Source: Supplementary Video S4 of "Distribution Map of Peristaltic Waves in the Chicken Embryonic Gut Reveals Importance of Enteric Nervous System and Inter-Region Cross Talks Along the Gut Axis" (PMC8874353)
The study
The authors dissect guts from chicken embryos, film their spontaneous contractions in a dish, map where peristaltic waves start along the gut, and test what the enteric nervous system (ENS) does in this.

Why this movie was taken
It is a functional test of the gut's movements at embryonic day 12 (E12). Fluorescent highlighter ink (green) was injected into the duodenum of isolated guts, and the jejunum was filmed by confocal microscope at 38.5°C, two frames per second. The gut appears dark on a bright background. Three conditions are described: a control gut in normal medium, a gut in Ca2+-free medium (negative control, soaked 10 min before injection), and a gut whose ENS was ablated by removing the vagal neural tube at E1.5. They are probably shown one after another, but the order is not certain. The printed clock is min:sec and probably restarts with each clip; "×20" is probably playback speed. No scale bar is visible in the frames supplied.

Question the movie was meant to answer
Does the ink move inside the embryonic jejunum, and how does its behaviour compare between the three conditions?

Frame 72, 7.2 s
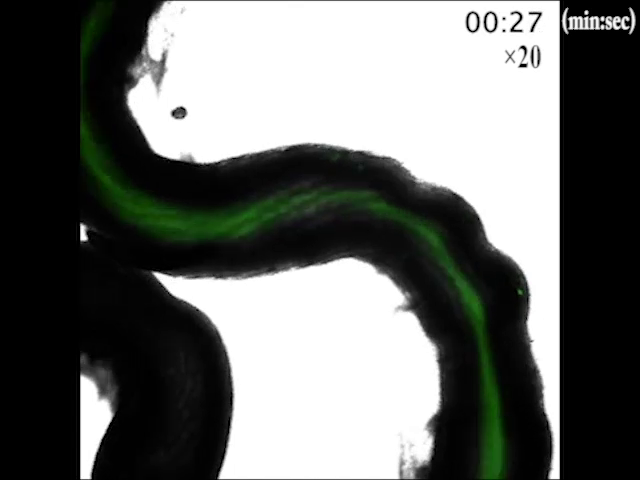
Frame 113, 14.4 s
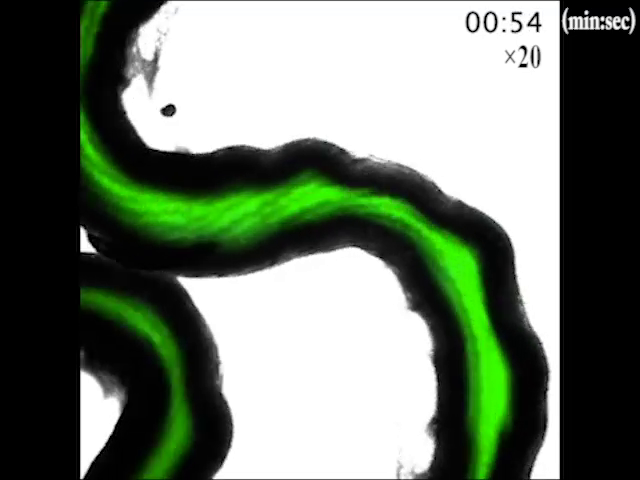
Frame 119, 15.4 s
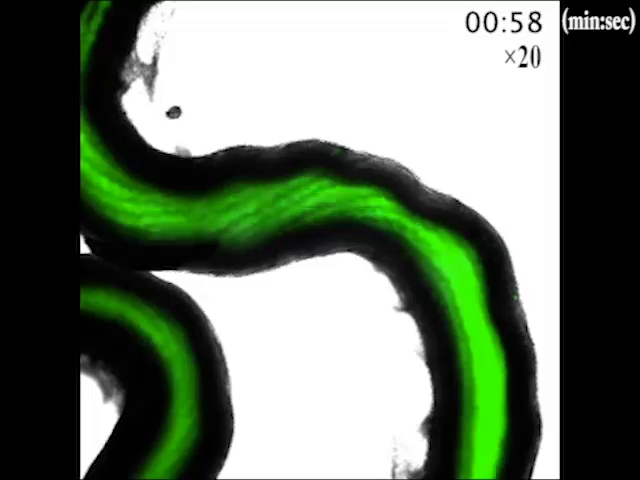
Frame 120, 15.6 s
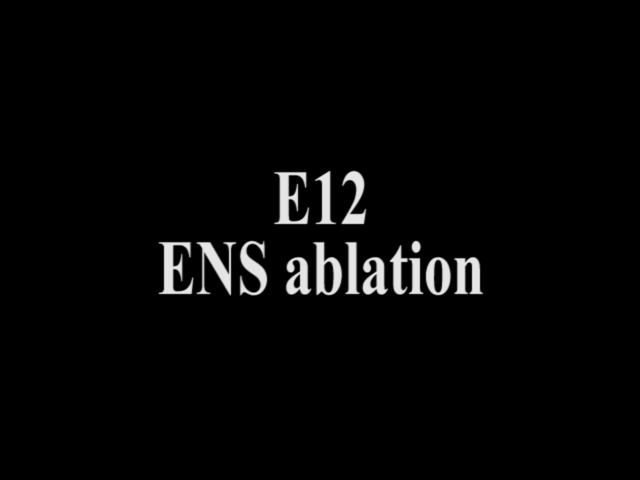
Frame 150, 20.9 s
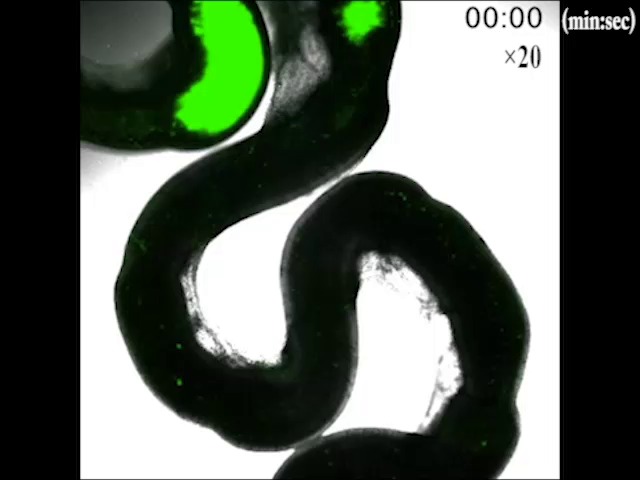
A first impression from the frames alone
Rings travel about twice as fast and farther in the ablated gut than in the control. Seen: by the notes' estimates, control rings drift a quarter to a third of a gut width in about 10 s before opening. Ablated-gut rings cover about one and a half gut widths in 24 s, or one gut width in 16-18 s. In gut widths per second, the ablated rings are therefore roughly twice as fast, and they live longer. Inference: at E12 the ENS may already restrain the spread or duration of muscle excitation even though it is not needed to start it. The alternative is that the control lumen was full of ink while the measured ablated segments were empty, so filling could slow or pin the rings. There is one gut per condition, and gut width may differ between them.

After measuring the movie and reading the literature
No doubled wave speed in nerve-ablated gut
Contraction rings in one chick gut without its own nerves looked about twice as fast as in one normal gut, but much of the gap comes from the normal gut being wider, the rest is not statistically distinguishable, another normal gut has faster rings, and the paper's own measurements in several guts show no doubling.

The decisive test, many control and ablated guts matched for filling with tetrodotoxin added to controls, cannot be run on these movies. Video 4 has one gut per condition.

The proposal was that gut contractions travel twice as fast, and live longer, without the gut's nervous system, implying that nerves restrain the muscle at day 12.

Something is visible. In gut widths per second, tracked rings were 1.8-2.5 times faster in the ablated gut in 3 of 3 settings, and one long ridge can be followed by eye for most of the minute. But equal scale bars show that the control segment is simply wider, 110 against 77 px, which alone gives 1.43-fold. In mm/min the ratio is 1.3-1.7, never significant (p 0.27 or more; 9-10 control and 12-17 ablated rings). Long-lived rings were 2 of 9 in the control and 3 of 14 in the ablated gut; median lifetimes did not differ.

A second method gave 1.9-fold in widths per second with width-scaled sampling. With equal sampling the ablated gut was slower in px/s in 18 of 18 settings, and at most 1.29-fold faster in widths. The result depends on method and units.

Other movies are mixed. In normal Video 1, 3 of 3 guided waves ran at 0.094-0.105 widths/s across at least 2.8-3.5 widths, faster than any of the 14 tracked ablated rings. The guide lines were read by eye, so correlations are partly built in. Against my reading, an unguided tracker found longer-ranging, faster rings in ablated Video 2 than in Video 1 at one setting (p=0.019 and 0.023) but not the next; it missed Video 1's obvious waves, so I give it little weight. Also against me, waves in the one gut of Video 3 sped up after tetrodotoxin, on few valid pairs. Control rings before (3) and after (6) ink overlap in speed, too few to exclude an effect of filling.

The paper measured wave speed: control medians 4.24 aboral and 3.51 oral mm/min, ablated 3.21 and 3.81, tetrodotoxin 3.53 and 4.08. My tracked speeds are lower, so my method probably favours slow waves. Fig. S3 shows wide variation among 14 normal guts. Earlier work saw no tetrodotoxin effect on speed at days 7 and 9.

I infer that unequal width, ring choice and variation between single guts explain the impression. The cause remains untested. Ring lifetime and range were not found in the paper, so only that question is left open, with little support here.

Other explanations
1) Ink filling slows or pins control rings (about 10% as a contributor). For: the control lumen fills from about 10 s, measured ablated limbs stay mostly empty. Against: control rings before ink 0.2, 1.2, 1.8 px/s (n=3), after 2.1, 0.8, 0.6, 3.2, 1.1, 2.1 px/s (n=6); tensor 0.045 before, 0.053 widths/s after. Too few to exclude. 2) The ENS truly restrains speed or range at E12 (about 6%). For: Video 3, one gut after TTX: tensor 0.029-0.031 to 0.054-0.058 widths/s; left-arm lag 0.031-0.033 to 0.047-0.050; Video 2 vs Video 1 tracker: range p=0.019, speed p=0.023 at one setting, p=0.116 and 0.341 at the next; rings of 19 s or more 8 of 20 vs 3 of 13, and 6 of 16 vs 1 of 7. Against: that tracker missed the broad waves plainly visible in Video 1, which run at 0.094-0.105 widths/s; valid lag pairs after TTX fell to 6, 2, 1 and 1; paper medians with TTX are comparable (n=4 guts); TTX had no significant effect at E7 (n=6) and E9 (n=4) in PMC5319669. 3) Different jejunal position or local origins and collisions: an inverted V and a merging pair are seen in the ablated gut; part of gut-to-gut variation. 4) Clock or splice fault: only isolated near-identical frame pairs, no frozen run; unlikely.

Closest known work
PMC8874353 (opened; source) is nearest: same ablation, stage and region, wave speeds in several guts, no doubling, the faster direction swaps. It does not report ring lifetime or range in the passages read. PMC5319669 (opened by passage): no significant TTX effect on speed, frequency or amplitude at E7 and E9; waves in cultured aganglionic hindgut; earlier stages. PMC9465477 (opened): commentary on the source; constant speed about 30 um/s (1.8 mm/min) at E8-E12, origins explained by muscle refractoriness, colliding waves annihilate. PMC6826228 (tried, not available): known only through the source's citation. PMC7817771 (abstract only): adult mouse, nerves cluster myogenic contractions. Left as new: nothing established; only an untested question about ring lifetime and range.

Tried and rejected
First tracker with strong high-pass pulled ridges to fixed positions. Blob regressions disagreed between directions. Control far limb: one edge cropped, no speed given. Ablated arc 0-210 touches neighbours, excluded. Width-scaled tensor (1.9-fold in widths/s) uses different pixel sampling in the two guts; equal sampling removed most of it. Same tracker on Videos 1 and 2 favoured the claim at the lowest prominence, but missed the visible broad waves of Video 1. The guided measurement that followed searched near lines read by eye, so its high correlations are partly built in: reverse-direction guides still passed 58 and 45 of 77 columns. Video 1 and 2 tensor values (0.055 and 0.048) are similar but mix edges and arrows. My earlier statement that Video 1 rings cross more than four widths was by eye; measured range is 2.8-3.5 widths. Literature searches 21, 22, 30-32, 37 found no direct match.

